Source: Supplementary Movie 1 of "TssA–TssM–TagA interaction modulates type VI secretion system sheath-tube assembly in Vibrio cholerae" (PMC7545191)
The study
The T6SS is a needle-like weapon whose sheath is built around an inner tube, on a baseplate anchored by a membrane complex. The authors delete or overexpress single components and image the sheath by fluorescence microscopy to see what each does in starting and stopping assembly.

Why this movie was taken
It accompanies the tests of membrane complex and baseplate mutants. From the text, the cells are most likely a deletion mutant of tssM (an inner-membrane protein of the membrane complex) carrying VipA-N3-sfGFP, a sheath protein with a three-amino-acid insertion that blocks contraction; the exact strain is not stated in the caption. Green is the sfGFP-tagged sheath protein; grey appears to be the transmitted-light image of the cells. Widefield time-lapse, 10 s per frame according to the methods. The number in the corner is 1 at the start and 4 at the end, probably numbering successive example clips rather than giving time. The scale bar length is not printed.

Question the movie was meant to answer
Where in the cell does labelled sheath signal appear, and how does it change over time?

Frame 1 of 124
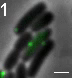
These Vibrio cholerae cells carry the parts of a contractile weapon. In wild-type cells, a TssJ–TssL–TssM complex in the envelope anchors a baseplate, from which an Hcp tube and a VipA/VipB sheath grow together across the cytoplasm, typically within tens of seconds. The sheath then contracts in milliseconds, drives the tube out, and ClpV recycles its subunits. Here VipA-N3 blocks contraction, so any sheath that forms should stay extended rather than fire. If this is the tssM mutant, as seems likely, the movie asks whether a sheath can start without a complete anchor, and where.

At this moment no cell shows a long sheath spanning its width. VipA-N3-sfGFP is instead gathered into compact spots: one at a cell pole, one at the side of the central cell, a fainter one where that cell meets its neighbour, and a bright one in a cell at the field's edge. The central cell also has diffuse cytoplasmic signal, probably unassembled subunits, while most neighbours are almost dark, so labelled protein available for assembly seems to differ between cells. The spots could be short sheaths, sheaths seen end-on, or aggregates; a single frame cannot separate these. Elongation into a rod would favour assembly, whereas an unchanging spot would leave the question open.

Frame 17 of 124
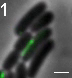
The central cell has assembled a sheath, which makes an inert aggregate unlikely for its side focus. For most of the interval that VipA-N3-sfGFP spot persisted, shifting only slightly. It then lengthened within a few frames into a straight rod covering nearly half the cell's length. If each frame is 10 s, that is well over a minute of lingering followed by less than about a minute of growth. Starting assembly, rather than polymerising, therefore seems to be the slow step, as expected if a missing TssM makes initiation inefficient.

The rod runs along the cell's side and keeps a bright spot at one end. This spot moved toward one pole while the other tip advanced the opposite way, suggesting a loosely held start site, though which end adds subunits is unresolved. Diffuse signal in this cell fell, consistent with subunits joining the sheath, although bleaching may contribute. The fainter foci drifted around neighbouring cells' poles and weakened without elongating.

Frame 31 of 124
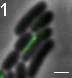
The central cell's sheath has nearly finished growing and now persists as a straight, extended polymer. After the earlier rapid elongation, it gains only about a tenth in length, mostly early in the interval. If each frame is 10 s, it lasts more than two minutes without shortening or breaking up, as expected when VipA-N3 blocks contraction and therefore ClpV recycling.

The whole rod also creeps along the cell: its bright end advances toward the nearer pole while the opposite tip follows. Growth at one end alone would not move both ends the same way, so the sheath is probably sliding without a fixed envelope anchor, which fits loss of TssM. Diffuse VipA signal remains, so tagged VipA is probably not exhausted; a shortage of Hcp or a physical barrier at the envelope could explain the slowdown. The bright end dims somewhat, perhaps through bleaching or focus. Neighbouring cells still assemble no visible rod.

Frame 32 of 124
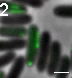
The movie now shows a different group of cells, marked as example 2, so the differences from the last frame are not something the first sheath did. Here one strongly labelled cell already holds an extended sheath: VipA-N3-sfGFP forms a straight rod along its side, about two-fifths of the cell's length, with a bright spot at its mid-cell end. The first example had the same arrangement, so the spot may mark a recurring start site, though its composition is unknown.

The same cell keeps a separate compact focus at one pole and plenty of diffuse VipA. Available VipA alone therefore has not turned every focus into a long sheath, consistent with initiation being limiting. A cell at the field's edge contains what look like parallel rods, perhaps sheaths accumulating because they cannot contract and be recycled. Most neighbours are nearly dark, so assembly may favour cells with more VipA. Whether the polar focus elongates remains to be seen.

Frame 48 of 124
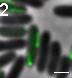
The polar focus has now become a second sheath, so it was a stalled assembly site rather than an inert clump. It sat at the pole for most of the interval, then VipA-N3-sfGFP extended from it along the side wall opposite the first sheath, reaching about a quarter of the cell's length. At 10 s per frame, that is nearly two minutes of waiting and under a minute of growth, again pointing to a slow start followed by fast polymerisation.

The bright spot stayed at the pole while the other tip advanced toward mid-cell. This fits the known addition of subunits at the end far from the baseplate, and supports the bright end as the start site. The first sheath barely changes, so the cell now holds two uncontracted sheaths. Its remaining diffuse VipA is somewhat dimmer, through incorporation, bleaching or both.

In the weakly labelled neighbour, a faint focus wanders around the pole without elongating, perhaps an unanchored or unproductive complex.

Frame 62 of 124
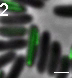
The polar start site has built a sheath that spans almost the whole cell, and growth has stopped at the opposite pole. The VipA-N3 rod advances steadily from about a quarter of the cell's length to near full length in roughly ten frames, about a minute and a half at 10 s per frame, then stays extended. The bright spot remains at its pole throughout, strengthening the case that subunits join at the far tip.

The first sheath, which shares this cytoplasm, does not lengthen. Its far tip already lies near the same pole, so cell geometry probably limits both sheaths. Diffuse VipA ahead of the advancing tip falls by at least a third before the tip arrives, so dwindling subunits may also contribute. As it lengthens, the new rod leaves the side wall and comes to lie beside the first sheath, where the two nearly merge; nothing shows that the polar site made more than one sheath.

The weakly labelled neighbour's polar focus fades without elongating, through dispersal, defocus or bleaching. In the cell at the field's edge, the rods shift relative to one another but persist.

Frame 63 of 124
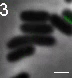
The movie has moved to a third group of cells, so the near absence of sheaths here reflects different cells and not disassembly of the previous ones. Nearly all of these bacteria lack both a visible VipA-N3 rod and clear diffuse cytoplasmic signal. One cell at the field's edge is the exception, with an extended sheath along its side and weak diffuse signal around it. A rod beside some unassembled VipA again fits assembly being favoured in cells with more labelled protein, although low expression and inefficient initiation without TssM would both leave most cells empty.

The lowest cell of the cluster has a very faint focus at its outer side, near mid-cell, barely above background. It could be a small start site like the lateral focus in the first example, or just a little clustered VipA. Elongation from such a dim cell would show that a large visible VipA pool is not required.

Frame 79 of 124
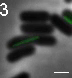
The long, dimly labelled cell above the lowest one has started a sheath near one pole and extended it to its mid-cell constriction. VipA-N3 is absent there at frame 64, appears as a faint polar focus at frame 65 and is a short rod by frame 67. It becomes a slanting rod over half the cell's length by about frame 75, roughly a minute and a half at 10 s per frame. The leading tip pauses near the constriction for about three frames, then moves just beyond it and stops, so the narrowing probably hinders it. If this is one dividing cell and not two overlapping cells, the tip passes the constriction by too little to show whether the halves still share cytoplasm.

The whole young rod slides off the pole within about two frames. Its trailing end then holds while the leading tip advances, and slips slightly back toward the pole at frames 77–78. The start site therefore seems not to be firmly held. Neither end keeps an obvious bright spot, so such a spot is not needed for growth. This cell showed no clear diffuse VipA beforehand, so a conspicuous pool is not essential, weakening the link between assembly and high labelling. The lowest cell's focus is too close to background to follow.

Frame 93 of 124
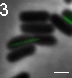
The finished sheath is still not held in place: it slides back toward the pole it had left and swings closer to the cell's long axis. The swing falls mostly within one frame, around frame 85, and the trailing end moves back close to the pole over about four frames, roughly 40 s at 10 s per frame. The far tip retreats by a similar small distance and does not recover, and the VipA-N3 rod keeps the same length. The whole polymer is therefore moving as a unit, with no visible growth at either end. In wild-type V. cholerae the site where a sheath starts stays static (PMC5511345), so this mobility fits loss of TssM, although the movie does not show the baseplate itself.

The rod now fills the space between pole and constriction, with its far tip at or just beyond the narrowing. A septum, a cell boundary or the shape of the cell could be what stops it there; exhausted subunits are also possible in such a dim cell. The sheath neither contracts nor breaks up. The edge cell's sheath also persists, and no other cell starts one.

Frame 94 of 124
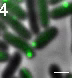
The movie has moved to a fourth group of cells, where many hold a clear diffuse pool of VipA-N3 yet hardly any has a long sheath, so the comparison with the third group reflects different cells. Several of these well-labelled bacteria instead concentrate VipA in one compact focus: two bright ones lie at the facing poles of neighbouring cells, another along a cell's side, and a fainter one beside a further cell. The fluorescence looks slightly offset from the cell outlines, so the focus that seems to lie between cells probably belongs to the central cell's pole.

Plentiful subunits alongside compact foci again suggest that starting assembly, not VipA supply, is limiting, as expected without TssM. In the second example a similar polar focus became a sheath, so these may be stalled start sites, but aggregates and end-on sheaths remain possible. A cell at the field's edge has a short streak that could be a sheath, while a few neighbours are nearly unlabelled.

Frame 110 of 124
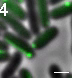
One of the bright polar foci has now started a sheath, so it was a stalled assembly site and not an inert aggregate. For the first five or so frames the focus only sat near its pole. VipA-N3 then extended from it to about a third of the cell's length within three frames and almost doubled by frame 105, before slowing as the far tip neared the opposite pole around frame 109. The bright spot hardly moved, again placing growth at the far tip. The young rod pointed into the cell, then swung against the side wall over about five frames, as if pivoting on a loosely held base.

Diffuse VipA in this cell dropped by about half, while the more strongly labelled neighbours dimmed by only about a tenth to a fifth, so incorporation probably explains most of the loss and bleaching a smaller part. Subunit depletion and the opposite pole could both slow growth.

The facing polar focus dims without elongating, a fainter one wanders along its cell and disappears, and the lateral focus persists. A streak appearing in the left-edge cell may be another sheath. In the cell at the opposite edge, the short streak present at the start fades by about half around frames 104–110; whether it moved out of view or focus, or broke up, cannot be told.

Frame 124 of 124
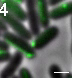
A second cell in this group, the one with its pole just above the empty-looking gap, has now begun a sheath. A faint VipA-N3 focus at that pole brightens over frames 117–119 and by frame 120 has become a short rod still touching the pole, so the polar focus seeded it. The rod then swings to the opposite side wall, its trailing end leaves the pole, and its leading tip runs out of view by the end. That is about 50 s from bright focus to long rod at 10 s per frame, again a slow start followed by fast polymerisation. A young sheath that slides off its start pole while growing repeats what the third group showed and suits a start site without a firm anchor. Here the brighter end is the leading one, so a bright spot does not always mark the start.

The earlier sheath stays extended without contracting, its growth apparently finished. The facing polar focus gradually regains brightness and lengthens slightly in the last frame, perhaps beginning assembly. The lateral focus on the edge cell shifts along the wall and weakens, which also suits a poorly anchored complex. Across the examples, initiation looks slow and its site unstable, while elongation remains possible.

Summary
The T6SS sheath normally polymerises from a baseplate held in the envelope by the membrane complex. In these cells, probably lacking TssM, VipA-N3 blocks contraction, so sheaths that form accumulate. The movie shows four groups of cells, each for 31 frames, about 5 minutes at 10 s per frame. In group 1, a lateral focus lingers for about two minutes, grows into a rod by frame 17 and then slides along the cell. In group 2, a cell with one sheath builds a second from a polar focus, starting shortly before frame 48 and nearly spanning the cell by frame 62. In group 3, a dim cell builds a sheath over frames 65–75; it slips off its pole while young and later slides back without changing length. In group 4, a polar focus becomes a long sheath around frames 100–110, and another cell starts one from its pole near frame 119. Starting appears slow and elongation fast. No followed sheath visibly contracts or disassembles, although a streak in an edge cell of group 4 fades for an unknown reason.

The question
The movie answers this partly. Labelled sheath appears as compact foci at poles or side walls (frames 1, 32, 94), as extended rods, often along the side wall (frames 17, 62, 93, 124), and as diffuse cytoplasmic signal that falls in a cell as its rod grows. Some foci wait a minute or more, then elongate within about one to two minutes, mainly at the tip away from the start site; others drift, fade or persist. Finished rods stay extended, as VipA-N3 sheaths also do with an intact membrane complex (PMC5797969), but they may slide or pivot. The strain is not confirmed and there is no wild-type comparison in this movie. Another movie of the study, labelled ΔtssM, shows mostly foci that jitter without elongating, while cells given tssM back show many rods; the examples here were therefore probably selected, and initiation frequency cannot be measured from them.

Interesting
First, a bright VipA-N3 spot often stays at the start end (frames 32, 110), but not in group 3, and in the last sheath of group 4 the leading end is brighter. It could be clustered VipA, several short sheaths or a sheath tilted end-on. The spot is clear; its nature is uncertain. Co-imaging a labelled baseplate protein, or cryo-electron tomography, could distinguish these.

Second, sheaths slide and pivot: in groups 3 and 4 a young rod leaves its start pole, and in group 3 the finished rod slides back close to it in about 40 s. In wild-type V. cholerae the start site stays static (PMC5511345), so the baseplate here may be free or only weakly tethered. I am fairly confident of movement, less of its cause. Tracking both ends with a labelled baseplate, with and without TssM, would test it.

Third, a dim cell builds a long sheath while brighter cells keep only foci (frames 93, 124). Initiation may depend on a factor other than VipA, perhaps chance baseplate assembly; non-contractile sheaths are known to need a functional baseplate (PMC5797969). Confidence is moderate, because few cells are seen. Measuring initiation against VipA and baseplate levels in many single cells would test it.

